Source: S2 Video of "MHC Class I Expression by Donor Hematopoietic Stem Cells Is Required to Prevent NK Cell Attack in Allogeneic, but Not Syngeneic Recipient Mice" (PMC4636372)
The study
The authors inject dye-labelled blood stem and progenitor cells (HSPCs) or differentiated blood cells, with or without MHC class I, into non-irradiated mice. They image the skull bone marrow of living, anaesthetised mice to follow the donor cells and the recipient's natural killer (NK) cells.

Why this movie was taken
It is part of the description of NK cell behaviour in mice given allogeneic HSPCs lacking MHC class I. NK cells from poly I:C-treated BALB/c mice were labelled with the membrane dye DiI (shown green) and injected into BALB/c mice; 24 h later the mice received MHC class I knockout HSPCs from B6 mice. Marrow was imaged 1 and 2 days after that; which day is shown is not stated. The caption mentions only NK cells as visible. Membrane dye is shared out when a cell divides. Track lines are red for NK cells with high DiI signal (RFU 25 or more) and blue for low (below 25). Single panel, 25 frames, clock 0 to 12 min (about 30 s per frame). Scale bar 15 µm.

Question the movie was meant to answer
How do NK cells move in the marrow, and is their movement related to their DiI level?

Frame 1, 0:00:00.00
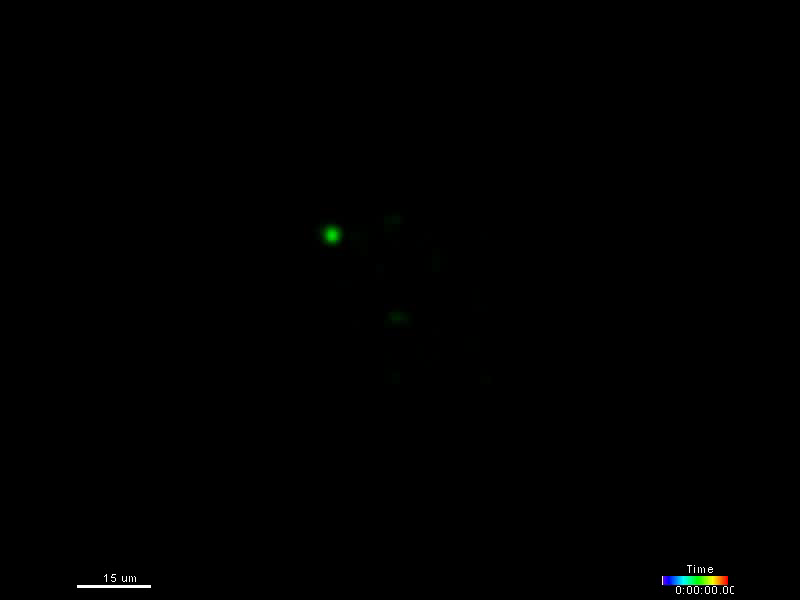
The system is the skull marrow of a living BALB/c mouse, where transferred NK cells patrol among vessels, stroma and blood-forming cells, none of which is labelled here. NK cells weigh activating signals against inhibitory receptors that read MHC class I, so a cell lacking it can be attacked as "missing self". Poly I:C mimics viral RNA and, through type I interferon, primes NK cells, so these were probably activated before transfer. The host has since received class I-deficient B6 HSPCs, likely targets, but their position is unknown, so a change of path cannot be tied to contact with one.

DiI sits in the membrane and is halved at each division, so a dim NK cell may be the offspring of one that proliferated. Uneven loading, greater depth or membrane loss could also dim it. The test is whether DiI level goes with a different way of moving.

At the start, one NK cell retains much DiI and looks compact and round, a shape that fits a cell not strongly polarised for crawling. About 20 µm away, a much fainter, slightly elongated signal is probably a low-DiI NK cell; even weaker specks cannot be assigned to cells. No tracks exist yet, so motility is still unknown.

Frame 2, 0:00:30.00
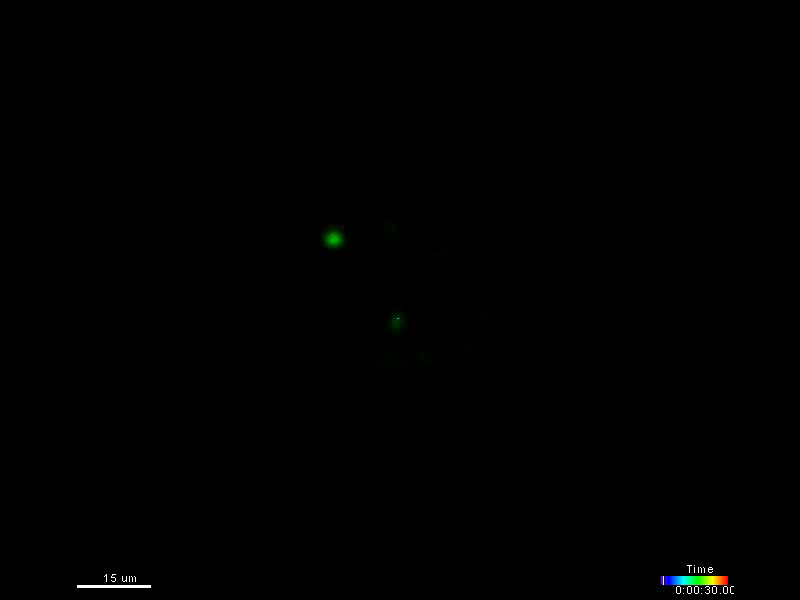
Neither NK cell has clearly begun to crawl. The high-DiI and low-DiI cells both shift by just under 1 µm, in nearly the same direction, so their spacing hardly changes. Two cells choosing the same step is less likely than the marrow moving slightly with the animal's breathing or pulse, so this shift says little about motility. In other tissues, crawling lymphocytes often cover several µm per minute, so a few more frames should separate migration from drift.

The low-DiI cell changes outline, from flattened to taller and slightly fuller. It may be remodelling its actin cortex, as lymphocytes do before or during crawling, but a signal this weak could also change through focus or noise. A tiny mark on it is probably the start of its track, which supports calling it a cell. The high-DiI cell stays compact and round and keeps its size, but its signal drops by about a fifth while the low-DiI cell's rises. A small change of depth fits both better than dye dilution by division, which would need two daughters.

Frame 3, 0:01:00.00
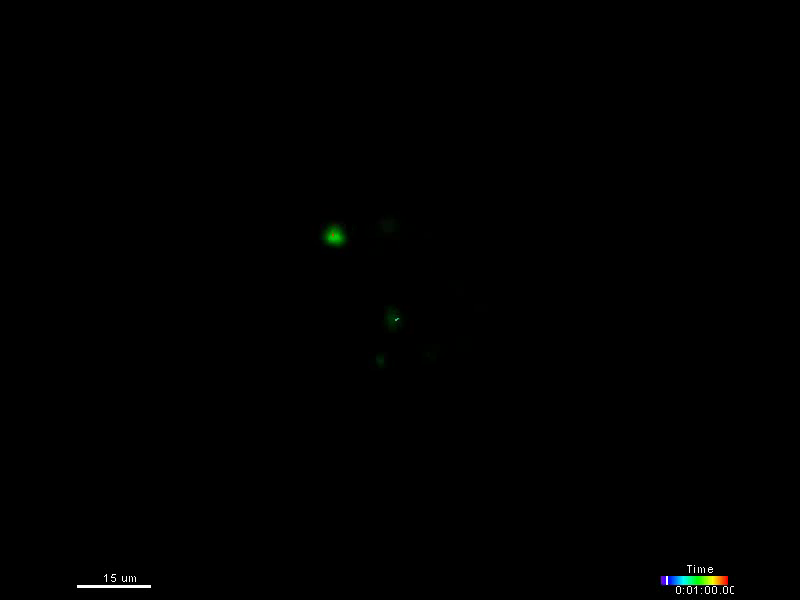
The two NK cells still stay nearly in place, but the low-DiI cell now gives a first hint of movement of its own. Both cells again shift less than about 1 µm in a shared direction, which fits marrow motion. The low-DiI cell also slips sideways by somewhat under 1 µm while the high-DiI cell barely does. Whole-tissue drift would not explain that difference, but uneven tissue motion or a changing outline in such a weak signal could.

The high-DiI cell changes from round to roughly triangular, with a broad base and a narrower top. It may be rearranging its actin cortex to probe its surroundings, although a focus change could do the same. Its track has now begun and assigns it to the high-DiI class.

A small weak signal becomes distinct about 9 µm from the low-DiI cell. It is probably another dim NK cell, or part of one, moving into the imaged depth; one frame cannot rule out membrane debris. Nothing shows a division.

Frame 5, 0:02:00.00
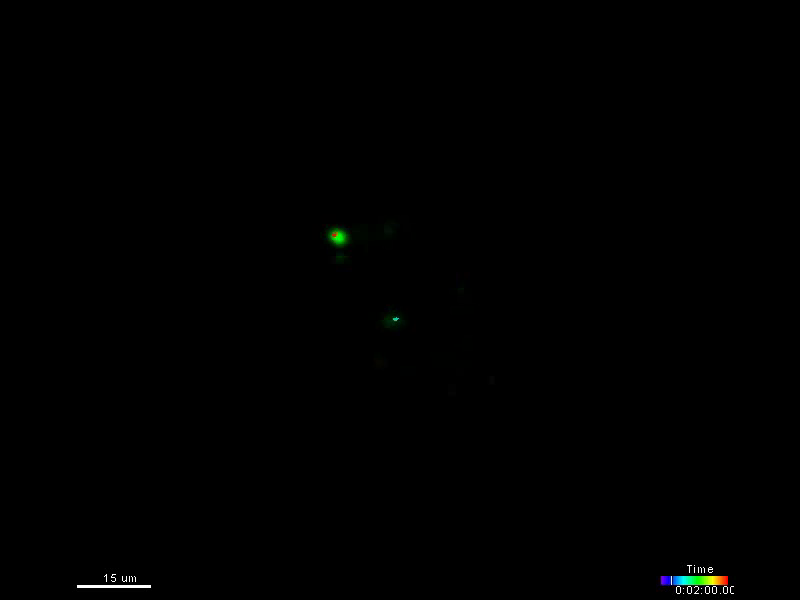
Both NK cells stay put, so two minutes in, neither high nor low DiI goes with migration. Each wobbles within about 1.5 µm and its track folds into a small knot, whereas a lymphocyte crawling at several µm per minute would by now have left its starting point. The cells may be held by integrin adhesion to stroma or by contact with an unlabelled neighbour, perhaps a target; they could also simply be resting between runs.

The high-DiI cell loses its triangular outline within 30 s and stays compact, so that outline was not lasting polarisation. The low-DiI cell goes from tall to broad without advancing, which fits cortical activity without traction, or just noise in a weak signal.

The small signal I called a probable NK cell faded within 30 s, so that identification now looks weak; a second speck came and went as quickly. By contrast, one very faint patch about 10–12 µm from the high-DiI cell has been there in every frame so far. It has no track, but its persistence fits a third, dimmer or deeper NK cell that also stays near its place; an autofluorescent marrow cell is possible too. Another faint patch lies about 4 µm from the high-DiI cell and could be a membrane fragment or protrusion.

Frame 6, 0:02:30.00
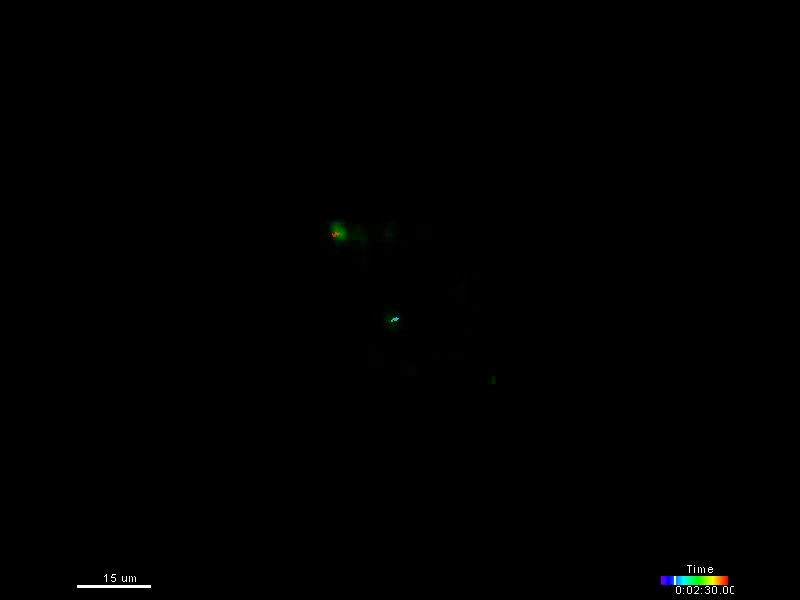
The high-DiI NK cell loses its compact, round outline and much of its signal within 30 s, most likely because it shifted in depth or changed shape so that less of its membrane lies in the imaged plane. Division would halve DiI per cell, but it should leave two similar daughters; only a much weaker patch lies about 4–5 µm to one side, and it could be a thin protrusion, a membrane fragment or background. The cell's visible signal moves by about 1 µm and its track lengthens only slightly, so this is not yet crawling. The patch I noted on another side has gone, which weakens the idea of a lasting protrusion.

The low-DiI cell also stays put. It narrows again while its track extends by well under 1 µm, so its outline keeps fluctuating without clear advance. About 23 µm from it, a speck brightens, but at roughly 1 µm across it is too small to call an NK cell. Neither DiI class has started to migrate.

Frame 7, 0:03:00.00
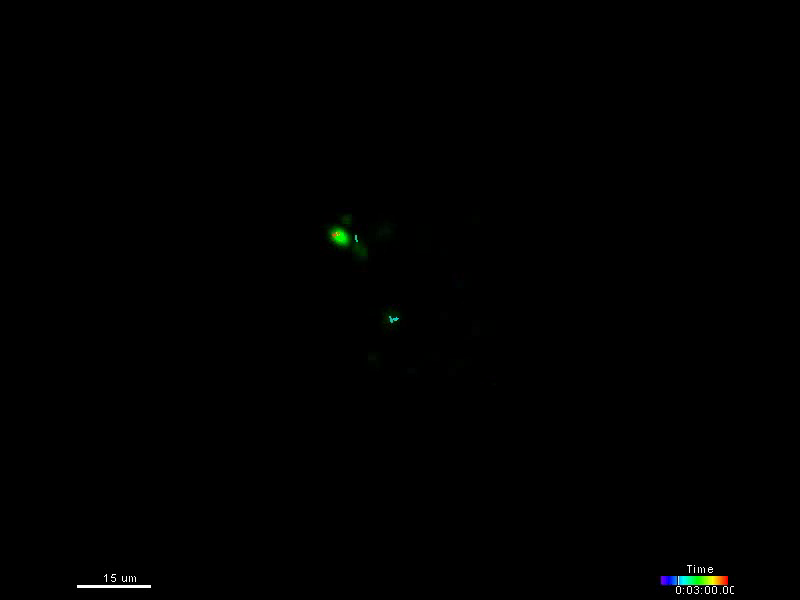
The high-DiI NK cell regains its bright, compact body within 30 s without leaving its place, so the previous dimming was a passing change of depth or shape, not division or lasting dye loss. It is slightly oval now, but its track stays knotted, so this is not migration.

A new low-DiI track begins about 3 µm from this cell, suggesting that the weak patch I read as a possible protrusion or fragment is a separate dim NK cell. If the patch is the same object in both frames, it moved about 3 µm along its neighbour's flank, a crawling pace, although the track itself spans only about 1.5 µm. The two may be touching, or simply sharing a niche at different depths. Another faint patch on a different flank remains unassigned.

The original low-DiI cell makes another step of about 0.5 µm in a new direction, consistent with wobbling in place. The distant speck has vanished, so it was probably not a cell.

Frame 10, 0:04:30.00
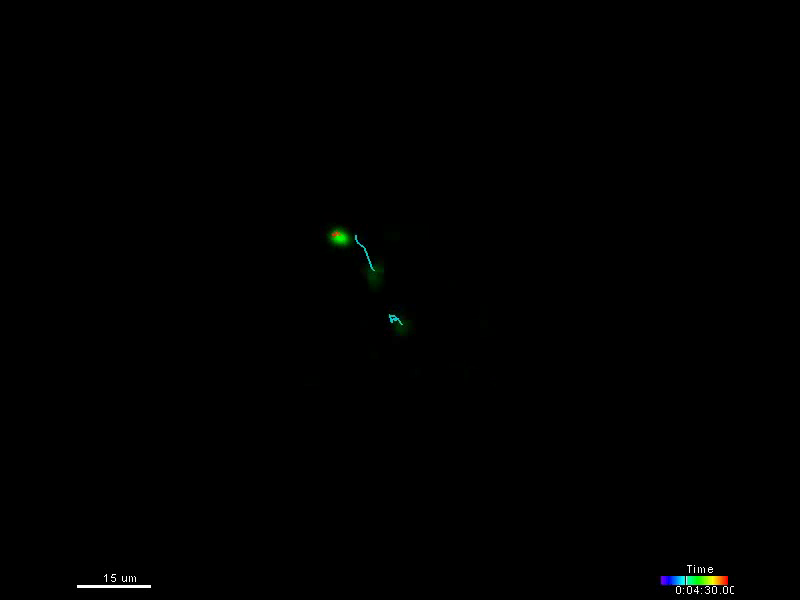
A low-DiI NK cell now migrates while the high-DiI cell stays put, the first clear difference between the classes in this movie. The cell first tracked beside its bright neighbour covers about 6–7 µm in 90 s on a nearly straight path, taking about 2 µm, then 4–5 µm, then under 1 µm per 30 s. Its elongation along that path fits amoeboid crawling, probably with actin pushing the front and myosin pulling up the rear. Its departure confirms it as a separate cell and ends any contact with its neighbour. How long the two were together is unknown, because a very faint signal was already on that flank by 1:30, before the cell was tracked.

The original low-DiI cell stays in its knot for a minute, then steps about 2 µm in a similar direction. This may start a run, but one step of a weak signal is slim evidence. The high-DiI cell's folded track rules out shared tissue drift, and its compact body fits firm adhesion or rest.

Prior proliferation may accompany motility, but three cells cannot establish that, and a chemokine cue or uneven dye loading remains possible.

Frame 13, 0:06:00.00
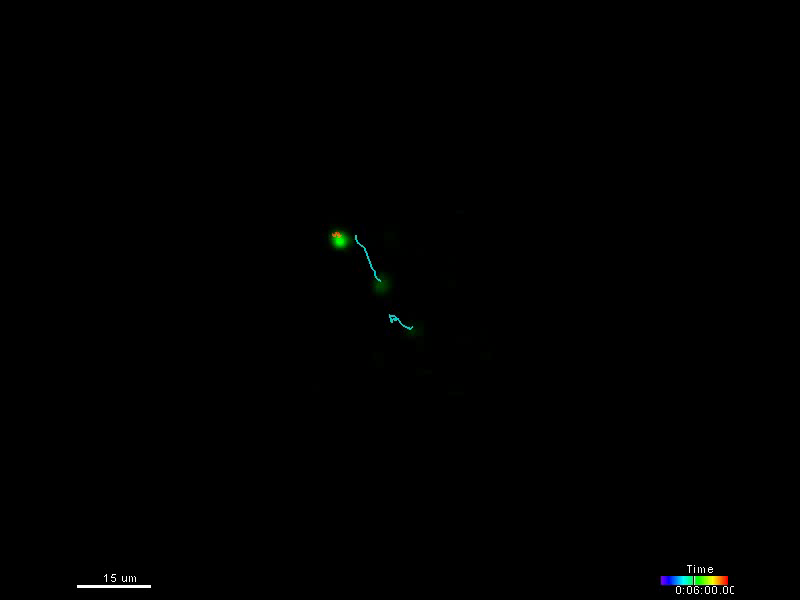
The fast low-DiI NK cell is dropping out of its run while the original low-DiI cell leaves its starting place, so motility here comes in bouts rather than as a fixed cell property. The first advances only about 2.5 µm in 90 s, in steps near 1 µm, roughly 40% of its previous pace, and it changes from elongated to round. That fits weakening front-rear polarity, as the actin front and myosin-driven rear relax. It may be pausing at an adhesive site or an unlabelled neighbour; a change of depth could also make it look rounder.

The original low-DiI cell steps about 1.5 µm, stalls, then adds about 1 µm. It is now about 4–5 µm from its origin, which supports the tentative run I suggested, though its fading signal makes the last step uncertain.

The high-DiI cell stays in its knot. Both dim cells have now travelled and the bright one has not, which strengthens the link with DiI level, but one bright cell cannot represent its class.

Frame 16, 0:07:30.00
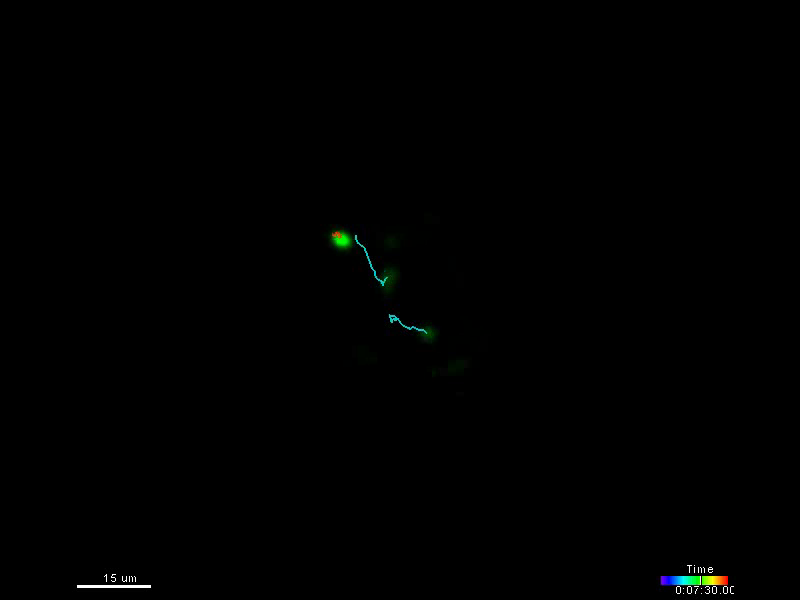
The two low-DiI NK cells now behave differently from each other: one sustains its run while the other pauses and turns. The original low-DiI cell advances about 3 µm in 90 s on a fairly straight path, and is now roughly 7 µm from its starting place. Its peak signal also rose more than threefold before weakening again; a cell cannot regain lost DiI this way, so it probably moved in depth. At its brightest it matched the high-DiI cell as that cell looked in its dip at 2:30, so brightness in a single frame does not separate the classes cleanly. The recovery supports the last step I called uncertain.

The formerly fast cell advances just under 1 µm, stalls for about 30 s, then turns back sharply by about 1.5 µm. It lengthens roughly along the new heading, which fits its actin front being rebuilt on another side. Such stop-and-turn behaviour suits local searching, though an unseen obstacle or contact could redirect it.

The high-DiI cell keeps its knotted track and compact, slightly oval body. The faint, untracked patch about 11 µm from it brightens briefly close to its old position, so it probably persists there as a dim object that is not migrating.

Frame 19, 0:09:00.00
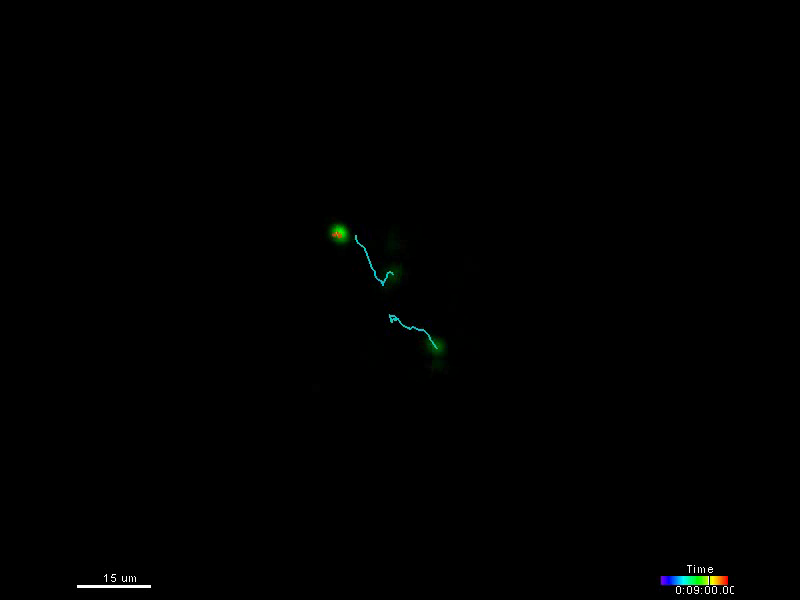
The original low-DiI NK cell turns and then surges after slowing almost to a stop, while the other low-DiI cell keeps searching one small area. The running cell bends its path by roughly 40° and advances about 3 µm in 90 s, most of it in a step of about 2.5 µm in the last 30 s, reaching about 10 µm from its origin. Its pace over the interval is therefore no higher than before. Slowing at the bend and then surging fits a cell redirecting its actin front, perhaps around an obstacle or along a stromal surface. A faint patch lies about 3–4 µm ahead. Weak signal was already there before the surge, when the cell was about 6 µm or more away, so it is more likely a separate object than a protrusion.

The formerly fast cell curls round in steps of about 1 µm or less, with little more than 1 µm of net gain. It brightens, rounds up and dims again, so depth or shape, not dye loss, explains the change.

The high-DiI cell's body shifts about 1.5 µm back over its knotted track, which fits rocking about one site, as in tethering. The contrast with DiI level persists, but still rests on three cells.

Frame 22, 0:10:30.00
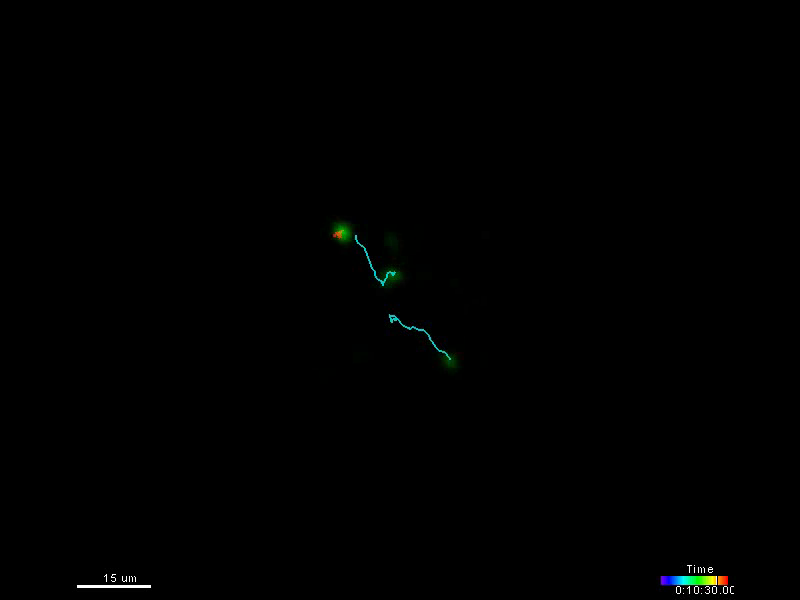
The original low-DiI NK cell keeps running while the other two stay where they are, so motility still differs within the low-DiI class. The runner advances about 4 µm in 90 s, in steps that lengthen from under 1 µm to about 2 µm, and is now about 14 µm from its origin. It veers briefly sideways and then resumes nearly the old heading, which fits a persistent actin front steering around a small obstacle in crowded marrow. The faint patch ahead fades and the cell does not follow it. The runner's late dimming probably reflects depth again.

The other low-DiI cell stops searching: its net shift is about 0.5 µm, and it lengthens and rounds by turns in place, as a resting or adherent cell might. The dim, untracked patch about 7 µm from it is now clearer and also holds its place to within a couple of µm. If it is a low-DiI NK cell, it is one that does not travel.

The high-DiI cell shifts nearly 1 µm and partly returns, and the paused cell makes almost the same out-and-back movement. Much of this rocking, which I likened to tethering, is therefore probably tissue motion. The high-DiI cell also dims by about a third without moving off, which fits a change of depth or shape.

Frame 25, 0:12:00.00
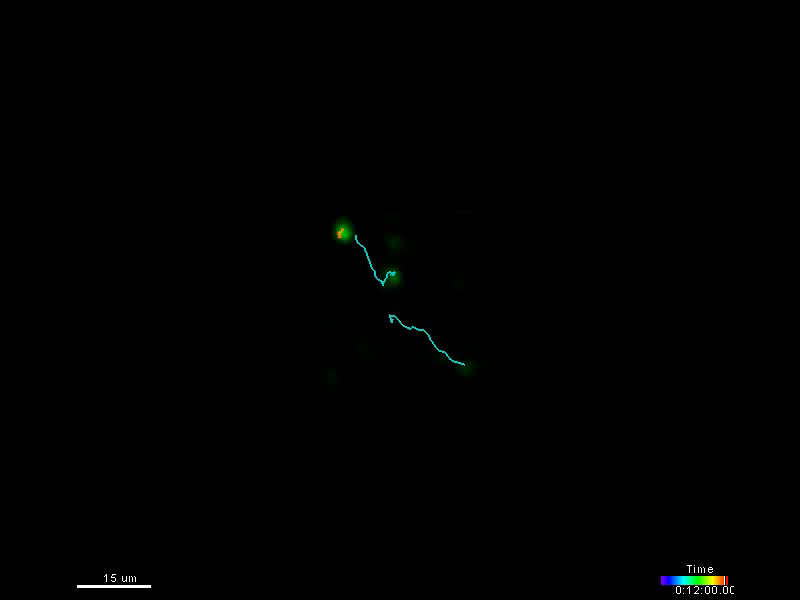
The original low-DiI NK cell finishes the movie still migrating, while the other low-DiI cell and the high-DiI cell hold their places. The runner advances about 3 µm in 90 s, in steps of roughly 1, 1.7 and 0.4 µm, ending about 17 µm from its origin. A faint patch appears about 3–4 µm behind it and stays put for 30 s as the cell moves on, then fades. This could be a trailing tail or shed membrane, which would lower DiI without division, or simply another dim object.

The paused cell makes almost no net progress, and the high-DiI cell lengthens slightly and rounds up again on its knotted track. The untracked dim patch between them brightens a little and stays within about 1 µm, so it still behaves as a stationary object.

Over 12 min, both tracked low-DiI cells travelled over 10 µm, in bouts, and the high-DiI cell stayed within about 2.5 µm. That fits prior proliferation and motility going together. But there are only three tracked cells, no visible division or target, and a possible dim cell that never left, so it is an association, not a cause.

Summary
Transferred NK cells in living marrow alternate between crawling, probably driven by an actin front and myosin-powered rear, and pausing, probably through adhesion or contact. DiI marks their membranes; less dye may mean more past divisions. Blood-forming cells, stroma, vessels and the class I-deficient donor cells are not visible.

For the first 2 min, one high-DiI and one low-DiI cell stay in place. A second low-DiI cell, tracked from 3:00 beside the high-DiI cell, crawls 6–7 µm by 4:30. It then slows, rounds up and turns sharply by 7:30, and from then on gains little ground, ending about 11 µm from its start. The first low-DiI cell leaves its starting place from about 4:30 and runs, with a near-stop before 9:00, to 12:00, ending about 17 µm away after bending its path. The high-DiI cell stays compact and within about 2.5 µm throughout, partly rocking with the tissue. A fainter, untracked signal about 10–12 µm from it recurs through the movie with no sustained run; it may be another NK cell, dimmer or deeper. No division or killing is visible.

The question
The movie answers partly. NK cells here move in bouts: runs at roughly 2–4 µm per minute, pauses and turns. Both tracked low-DiI cells travel, while the high-DiI cell keeps a knotted track; 4:30 shows the contrast first, 7:30 shows one low-DiI cell turning while the other runs, and 12:00 compares all the paths. Lower DiI therefore goes with greater movement among the tracked cells. With one high-DiI cell and two low-DiI cells, however, this is only an example, and the untracked dim signal may be a low-DiI cell that stays. DiI signal also varied with depth or shape, enough for one low-DiI cell at 7:00 to match the high-DiI cell at its dimmest, and low-DiI cells paused too, so dye level does not fix behaviour. Whether past division causes motility is not tested. Labelling itself is another possible influence: other tracking dyes measurably alter T cell speed (PMC4431811).

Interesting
1. The high-DiI cell never leaves its site. Its bright body is small for an NK cell, but the low-DiI cells look no larger, and NK cells in the companion movie from mice given wild-type HSPCs look similarly small and also stay near their places. Small size is therefore probably an effect of the display or optical section. The cell could be resting or adherent, dying, or a macrophage that took up dye; I am unsure which. Full depth stacks, a viability dye, and NK and macrophage markers would tell.

2. The two low-DiI cells set off within about 2 min of each other, on initial headings within roughly 30–40°. A shared chemokine cue or stromal track could guide them, but two cells may agree by chance; my confidence is low. CXCL12 acting on CXCR4 helps retain NK cells in marrow, while S1P5 favours their exit toward sinusoids (PMC3558687). Labelling vessels and stroma, blocking each receptor and comparing headings across many cells would test this.

3. One low-DiI cell stops and turns back within a small area, while the other runs on. It may have met a target or adhesive site; the arrest is clear, its cause a guess. Imaging labelled donor cells with or without class I, plus a calcium reporter in the NK cells, would show whether arrests coincide with contact and signalling.

